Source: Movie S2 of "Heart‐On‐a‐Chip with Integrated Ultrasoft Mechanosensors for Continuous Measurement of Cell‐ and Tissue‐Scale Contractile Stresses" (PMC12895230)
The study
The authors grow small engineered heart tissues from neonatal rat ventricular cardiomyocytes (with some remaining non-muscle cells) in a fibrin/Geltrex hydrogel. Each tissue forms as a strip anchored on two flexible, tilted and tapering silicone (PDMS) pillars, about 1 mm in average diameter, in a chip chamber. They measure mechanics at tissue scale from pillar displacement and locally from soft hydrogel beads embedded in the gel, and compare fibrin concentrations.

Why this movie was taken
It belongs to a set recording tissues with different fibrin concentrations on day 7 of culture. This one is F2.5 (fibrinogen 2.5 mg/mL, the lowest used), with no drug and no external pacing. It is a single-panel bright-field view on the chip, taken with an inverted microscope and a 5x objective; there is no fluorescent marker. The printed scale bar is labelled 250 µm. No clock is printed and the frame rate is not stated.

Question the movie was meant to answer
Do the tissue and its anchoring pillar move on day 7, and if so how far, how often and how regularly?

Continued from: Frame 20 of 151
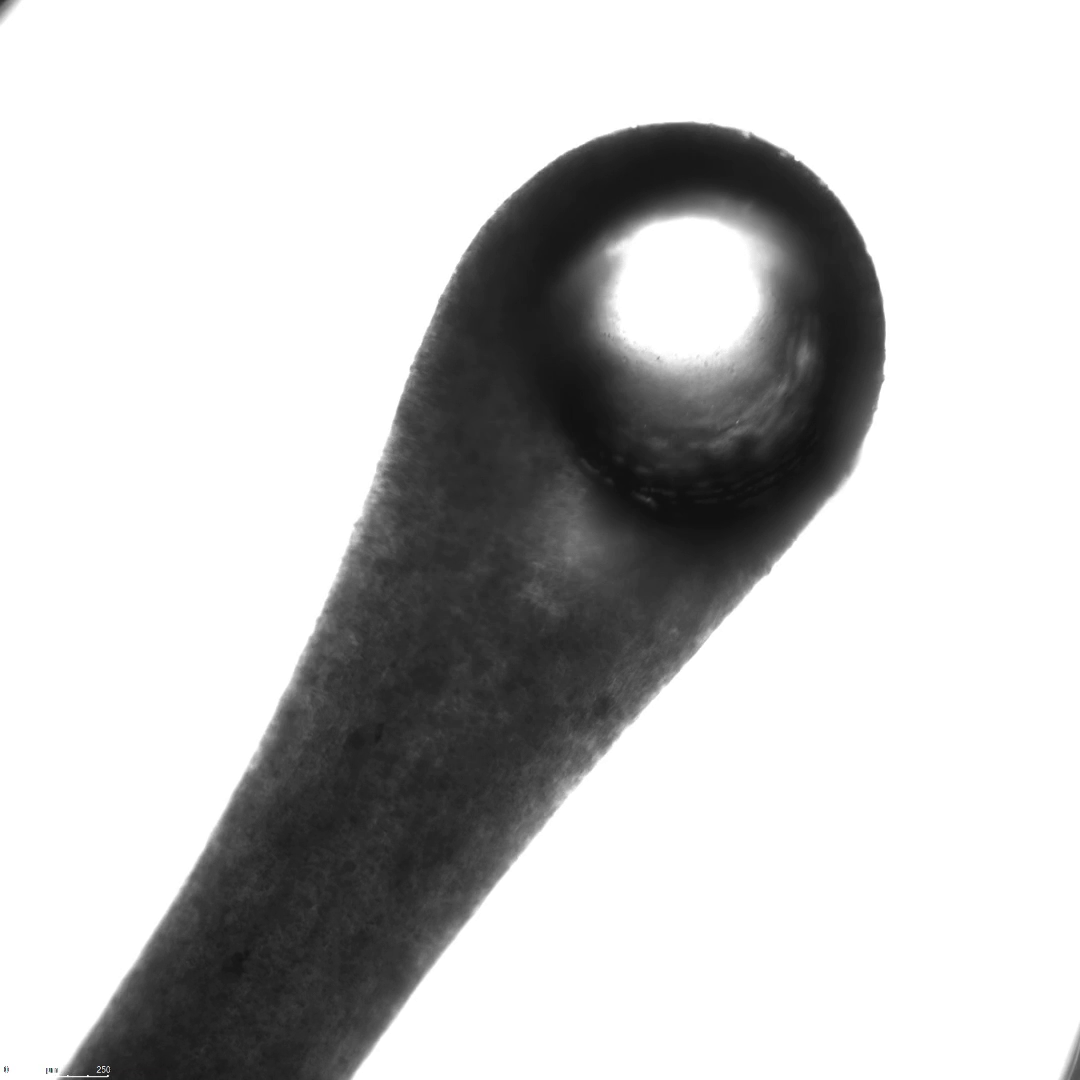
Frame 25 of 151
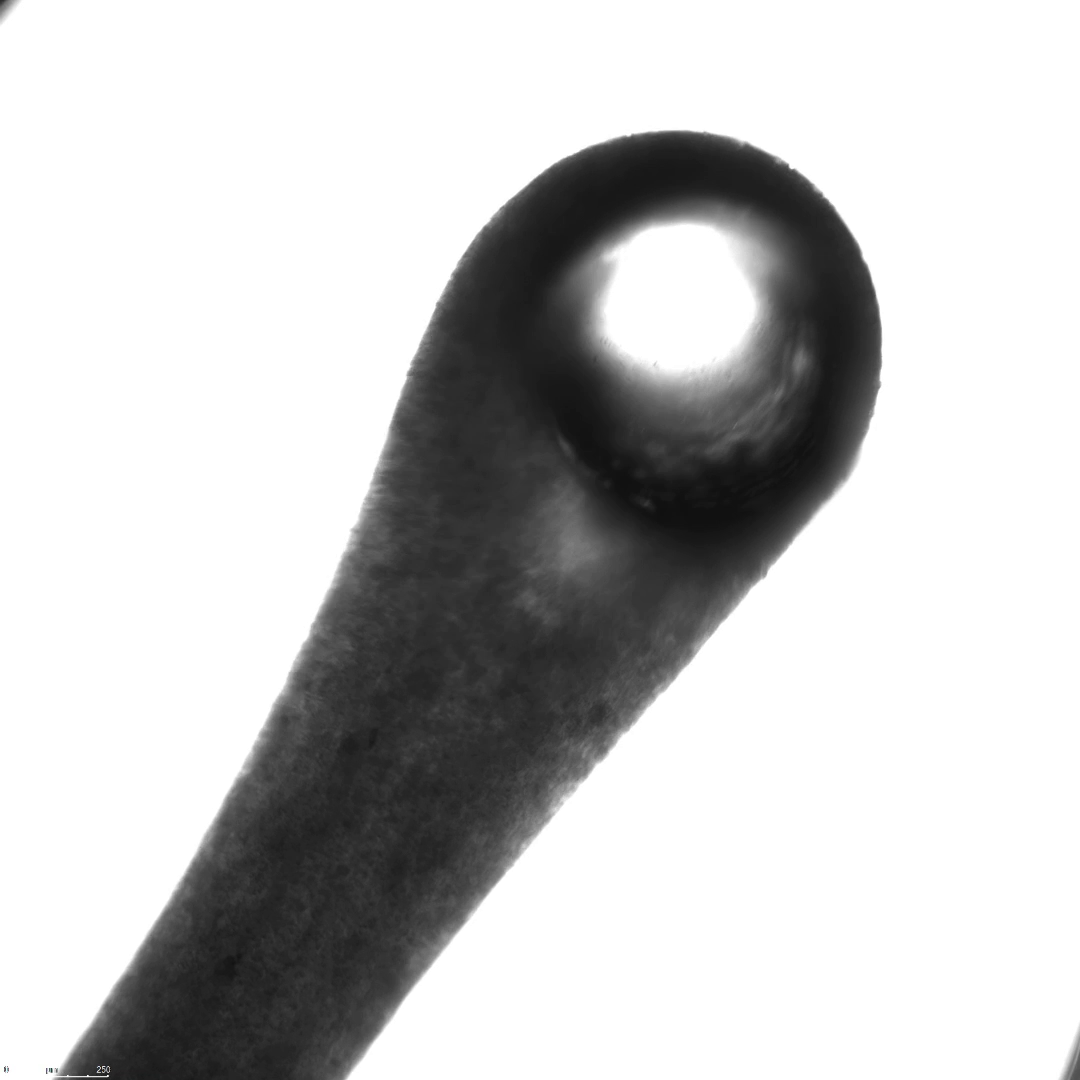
The tissue finishes relaxing from its second twitch and begins a third contraction. Between frames 20 and 22 the collar and pillar move less than about 5 µm and the last streaking along the flank disappears, so recoil was nearly complete by frame 20. By frame 25 the collar and the pillar's opening have each moved about 25 µm toward the strip, while the pillar's strip-side wall moves only about 10 µm, so the silicone is bending again.

Blurred tissue texture fits the fast rise. Landmarks down the strip move about 16 µm away from the pillar. Much of the early shortening therefore lies beyond the view, as at frame 12, but the collar has now gone further than they have, so the visible segment is starting to shorten too. Excitation may start in the distant tissue, but stronger muscle there could do the same.

Spontaneous depolarisation has probably triggered another calcium release. Successive onsets are now about 10–12 and 10–15 frames apart, compatible with regular beating, though coarse sampling could hide modest irregularity.

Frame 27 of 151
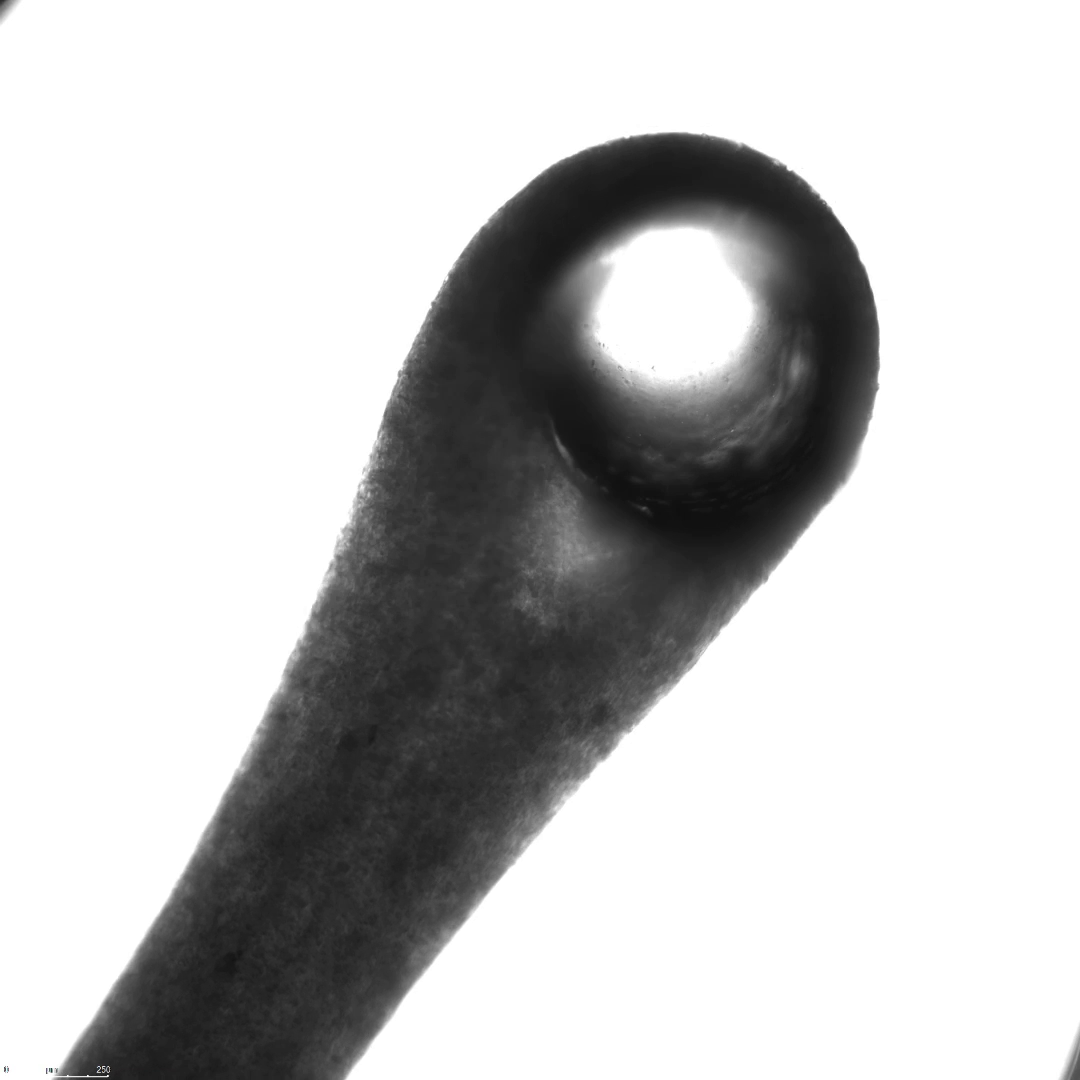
The tissue carries its third twitch to near its peak. The collar advances only about 7 µm further toward the strip, while the pillar's opening moves about 25 µm and its strip-side wall about 15 µm, so the silicone is still bending. Texture that was streaked sideways along the flank at frame 25 is now crisp, fitting motion that is dying away as myosin force approaches balance with the pillar's resistance.

The same flank bulges outward again, by roughly 25 µm, and the opposite one by about half that. Landmarks farther down have stopped moving away and have slipped about 6 µm back toward the pillar. Each of the last two twitches has thus moved tissue down the strip first and the pillar-side tissue later. A repeatable spread of activation, or weaker muscle near the pillar, could explain this; without a frame rate, conduction delay cannot be judged.

If frame 27 is close to the peak, peaks are about 10–13 and then 12 frames apart, compatible with steady automaticity.

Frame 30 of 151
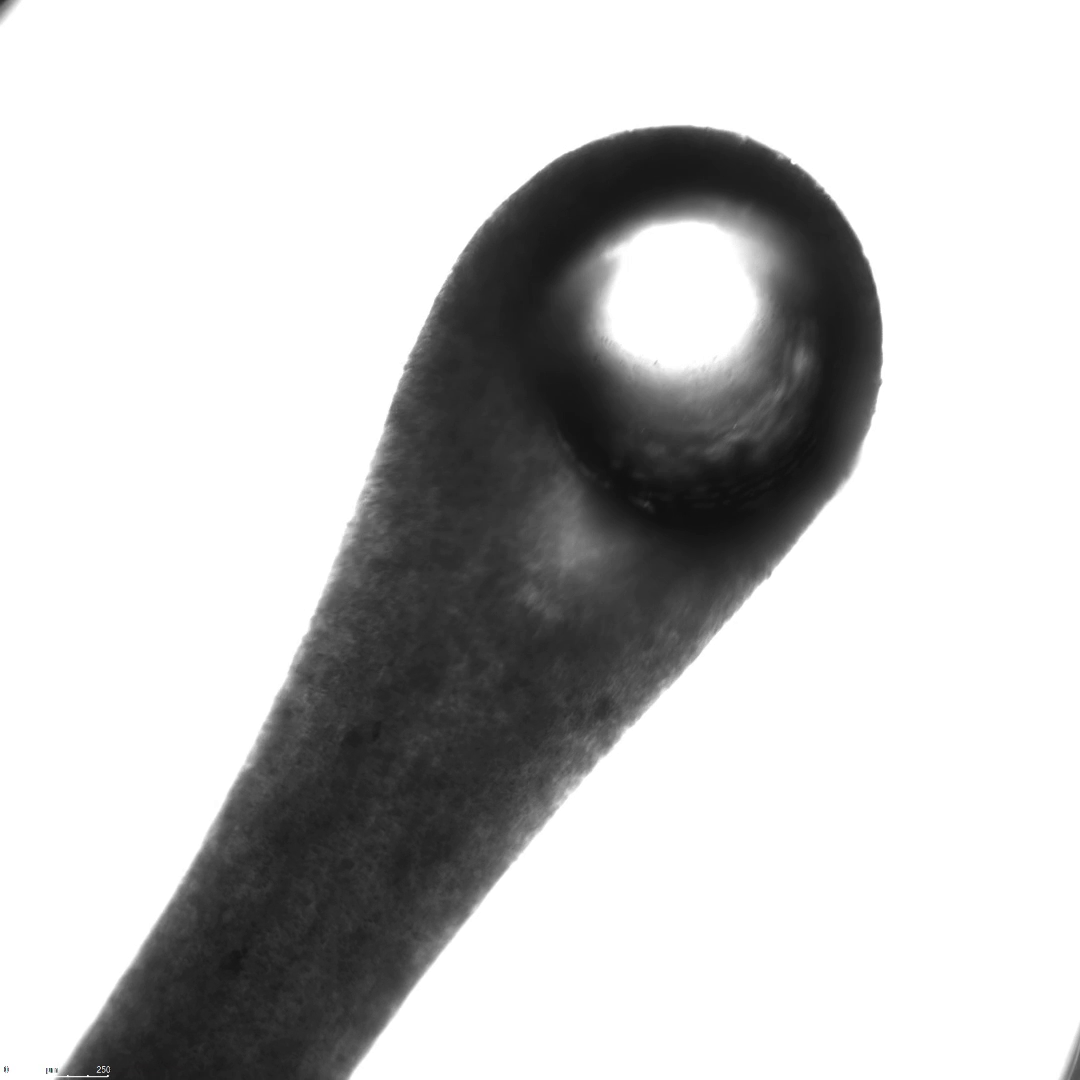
The tissue is relaxing from its third spontaneous twitch, with the pillar about halfway through its recoil. The collar has moved roughly 20 µm away from the strip and the pillar's opening about 25 µm, against only about 11 µm for its strip-side wall, so the silicone is unbending as before. Tissue texture and the edge of the pillar's wall are newly blurred while the outer rim stays sharp. This fits motion still under way, probably because falling calcium is releasing cross-bridges and the loaded pillar is pulling the muscle long again.

The flank that bulged draws in by only about 10 µm so far. Landmarks far down the strip have moved about 13 µm toward the pillar, reaching their rest position and slightly overshooting it. The distant tissue has thus finished re-lengthening while the pillar-side segment is still short, so relaxation, like the rise, comes earlier there.

This degree of recoil falls between those seen at frames 17 and 20, which puts the third relaxation about 10–13 frames after the second. That matches the peak spacing and supports steady automaticity, still over only three beats.

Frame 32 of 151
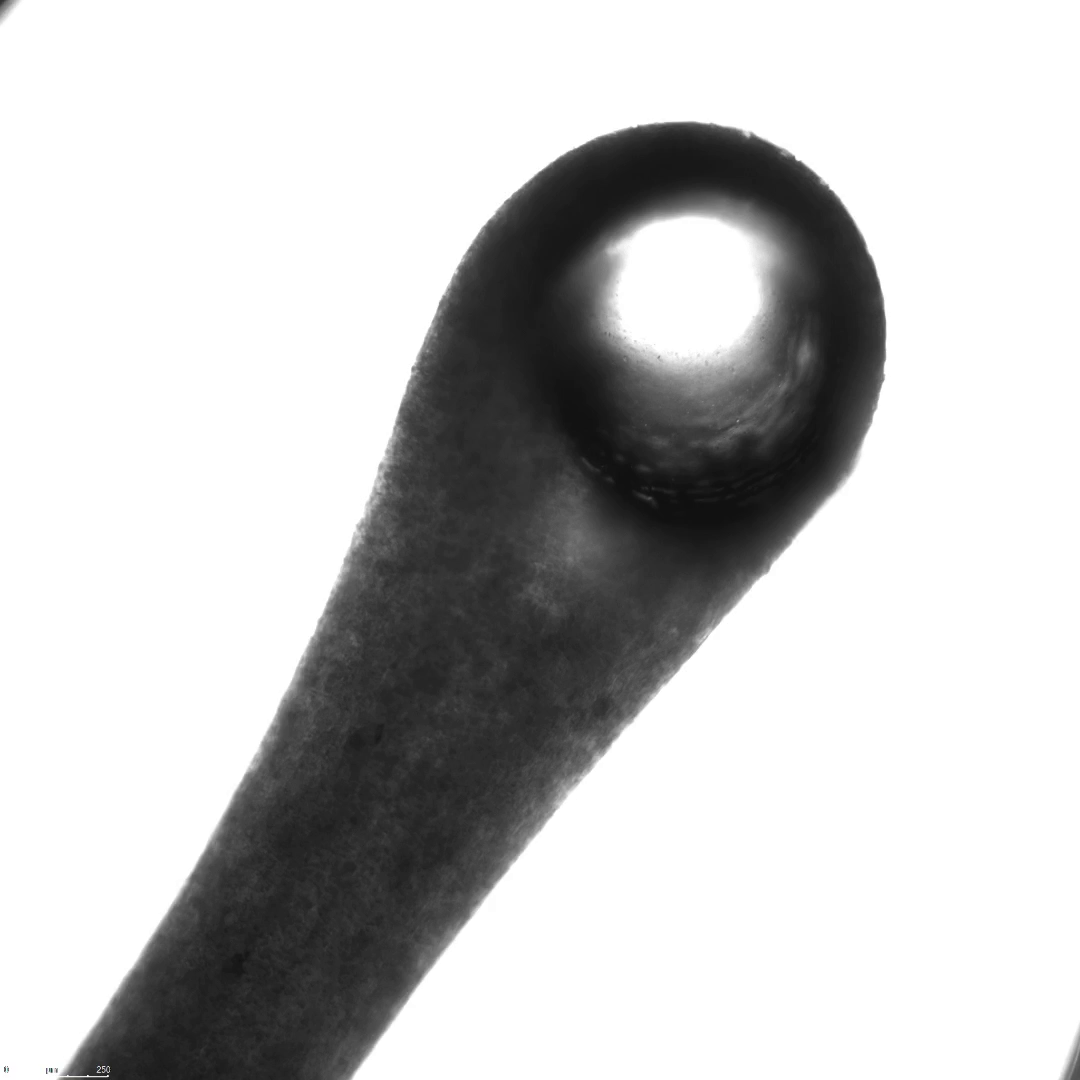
The tissue is finishing its third relaxation, with the pillar back at its rest position. The collar moves about another 13 µm away from the strip. The pillar's opening returns roughly 23 µm, but its strip-side wall only about 14 µm, as unbending silicone should. Cell texture along the flank, blurred at frame 30, is crisp again, so motion is dying away. Few myosin cross-bridges probably remain attached.

Summed since frame 27, the recoil (about 33 µm at the collar, 48 µm at the opening) cancels the third twitch's rise. The tissue therefore re-lengthens almost fully, without visible residual shortening at this precision.

The flank that bulged draws in by another 20–25 µm, the opposite one by about half that, and the distant tissue shifts mostly sideways; the asymmetry repeats, and the pillar-side tissue is the last to slim. This near-rest state comes about 10–12 frames after that at frames 20–22, again compatible with regular beating. A fourth twitch has not visibly begun.

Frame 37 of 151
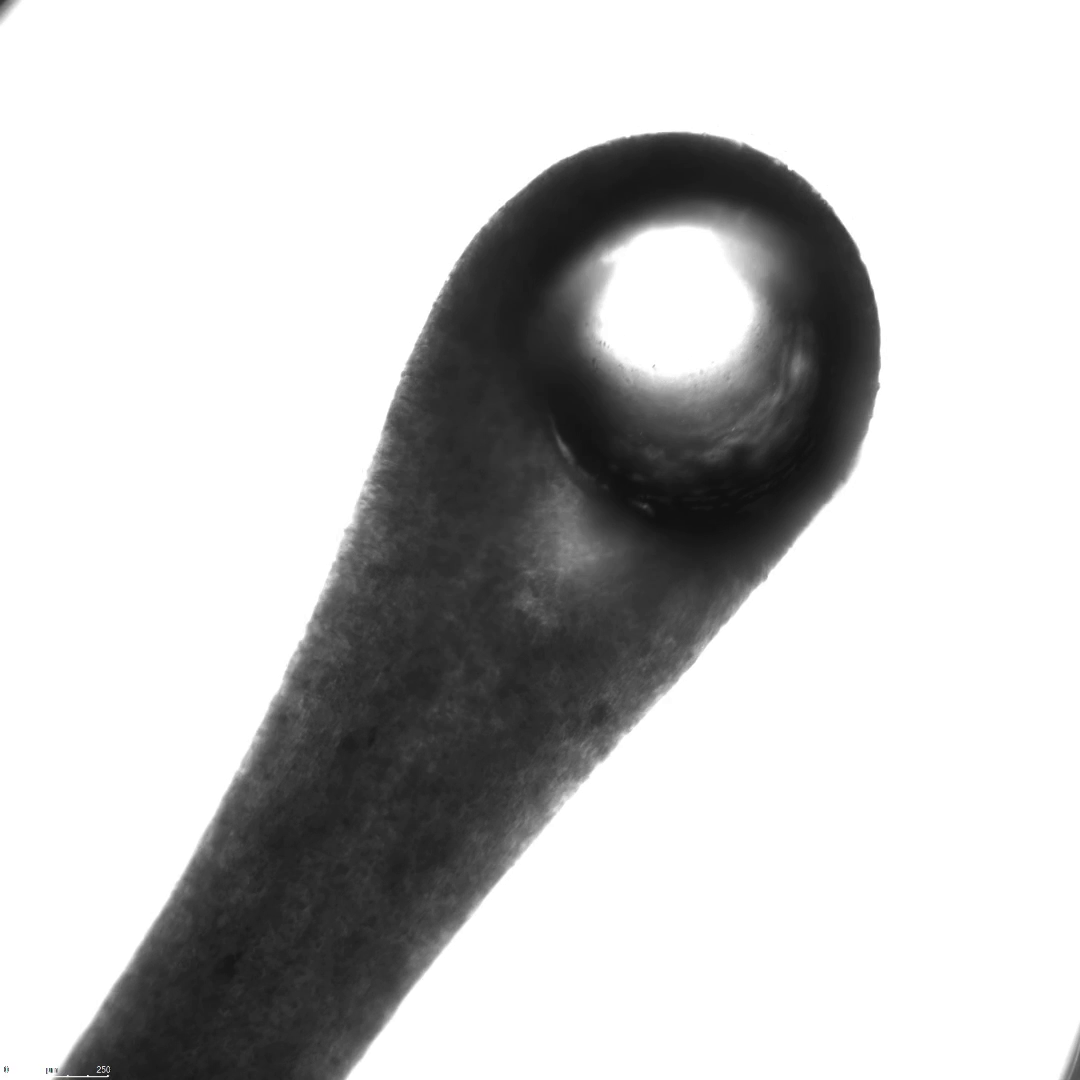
The tissue starts its fourth spontaneous twitch and is most of the way up its rise. At frame 35 texture far down the strip is smeared along the axis, with landmarks about 5–7 µm farther from the pillar. The collar has moved by about the same amount and the pillar's opening not at all, so early shortening again lies beyond the view. The early-activated or stronger muscle there probably takes up tension before the silicone visibly bends.

By frame 37 the collar has moved about 30 µm in all and the opening about 40 µm, against about 20 µm for the pillar's strip-side wall, so the pillar is bending as before. The distant landmarks have moved only about 15 µm, so the segment beside the pillar is now shortening as well. The same flank bulges again, by about 25 µm; its sideways-streaked texture suggests it is still moving, so the peak probably lies ahead.

This resembles frame 25, slightly further on, giving a repeat of about 11–12 frames. Four onsets now support regular automaticity.

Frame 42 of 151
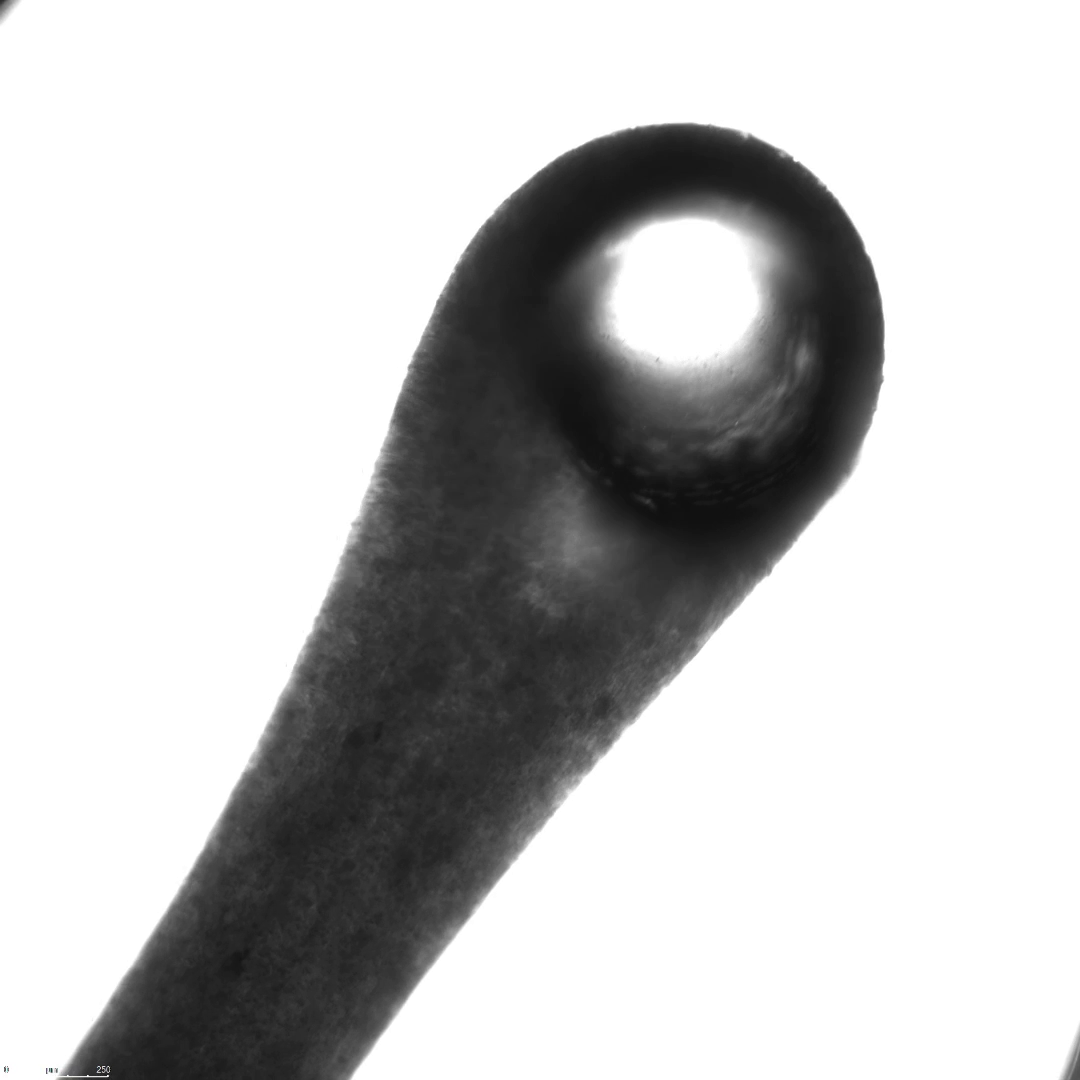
The tissue passes the top of its fourth twitch and then relaxes quickly, so its recoil has now been seen after all four contractions. At frame 40 the collar is within a few micrometres of its frame 37 position and the pillar's opening about 6 µm further in. Either a slightly higher peak passed between them, or myosin force and the pillar's resistance held near balance as a brief plateau. Meanwhile the distant tissue moves about 10 µm back toward the pillar, so muscle beyond the view is letting go while the pillar-side segment shortens further and keeps the load on.

By frame 42 the collar has moved about 23 µm away from the strip and the opening about 36 µm, against roughly 17 µm for the pillar's strip-side wall, so the silicone is unbending; calcium clearance has probably let cross-bridge number fall steeply. The flank that bulged draws in by about 23 µm. Distant landmarks now move mainly sideways, with only about 7 µm toward the pillar, so this fast re-lengthening is mostly beside the pillar.

A peak around frame 38–39 would follow the last by 11–12 frames, still compatible with steady automaticity.

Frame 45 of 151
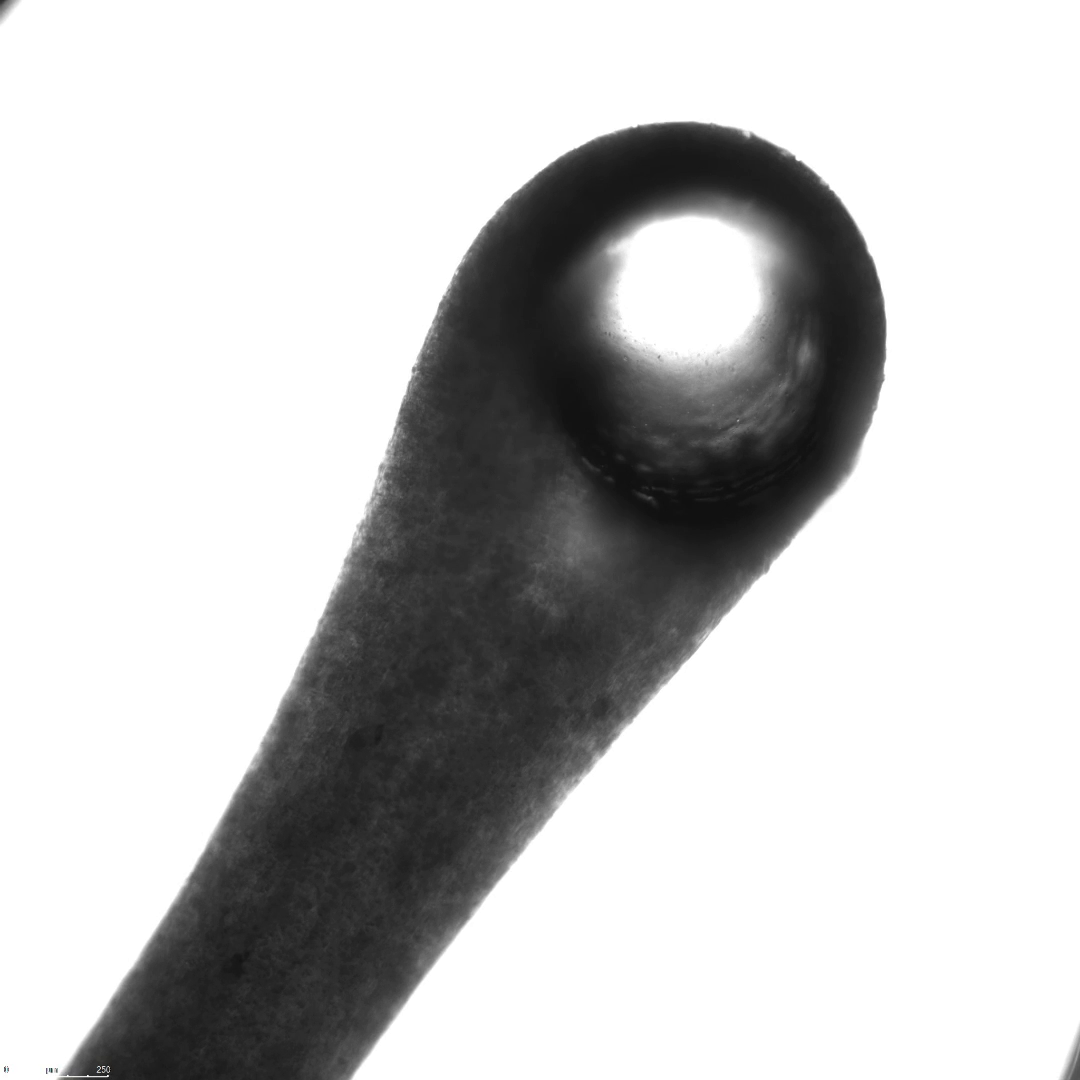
The tissue has all but finished relaxing from its fourth twitch, and the pillar is back at its rest position. The collar moves only about 6 µm further from the strip. The pillar's opening returns roughly another 11 µm, against about 9 µm for its strip-side wall. The flank that bulged draws in by about 14 µm, and its sideways-streaked texture at frame 42 is now crisp, so motion has nearly stopped. Cytosolic calcium is probably near its resting level, with few cross-bridges still attached.

Landmarks far down the strip shift only 2–3 µm, having completed most of their return before this. Late re-lengthening is therefore again mostly beside the pillar, the last part to slim. Similar near-rest states came at frames 20–22 and about frame 32, so the spacing remains compatible with steady automaticity. A fifth twitch is not yet evident.

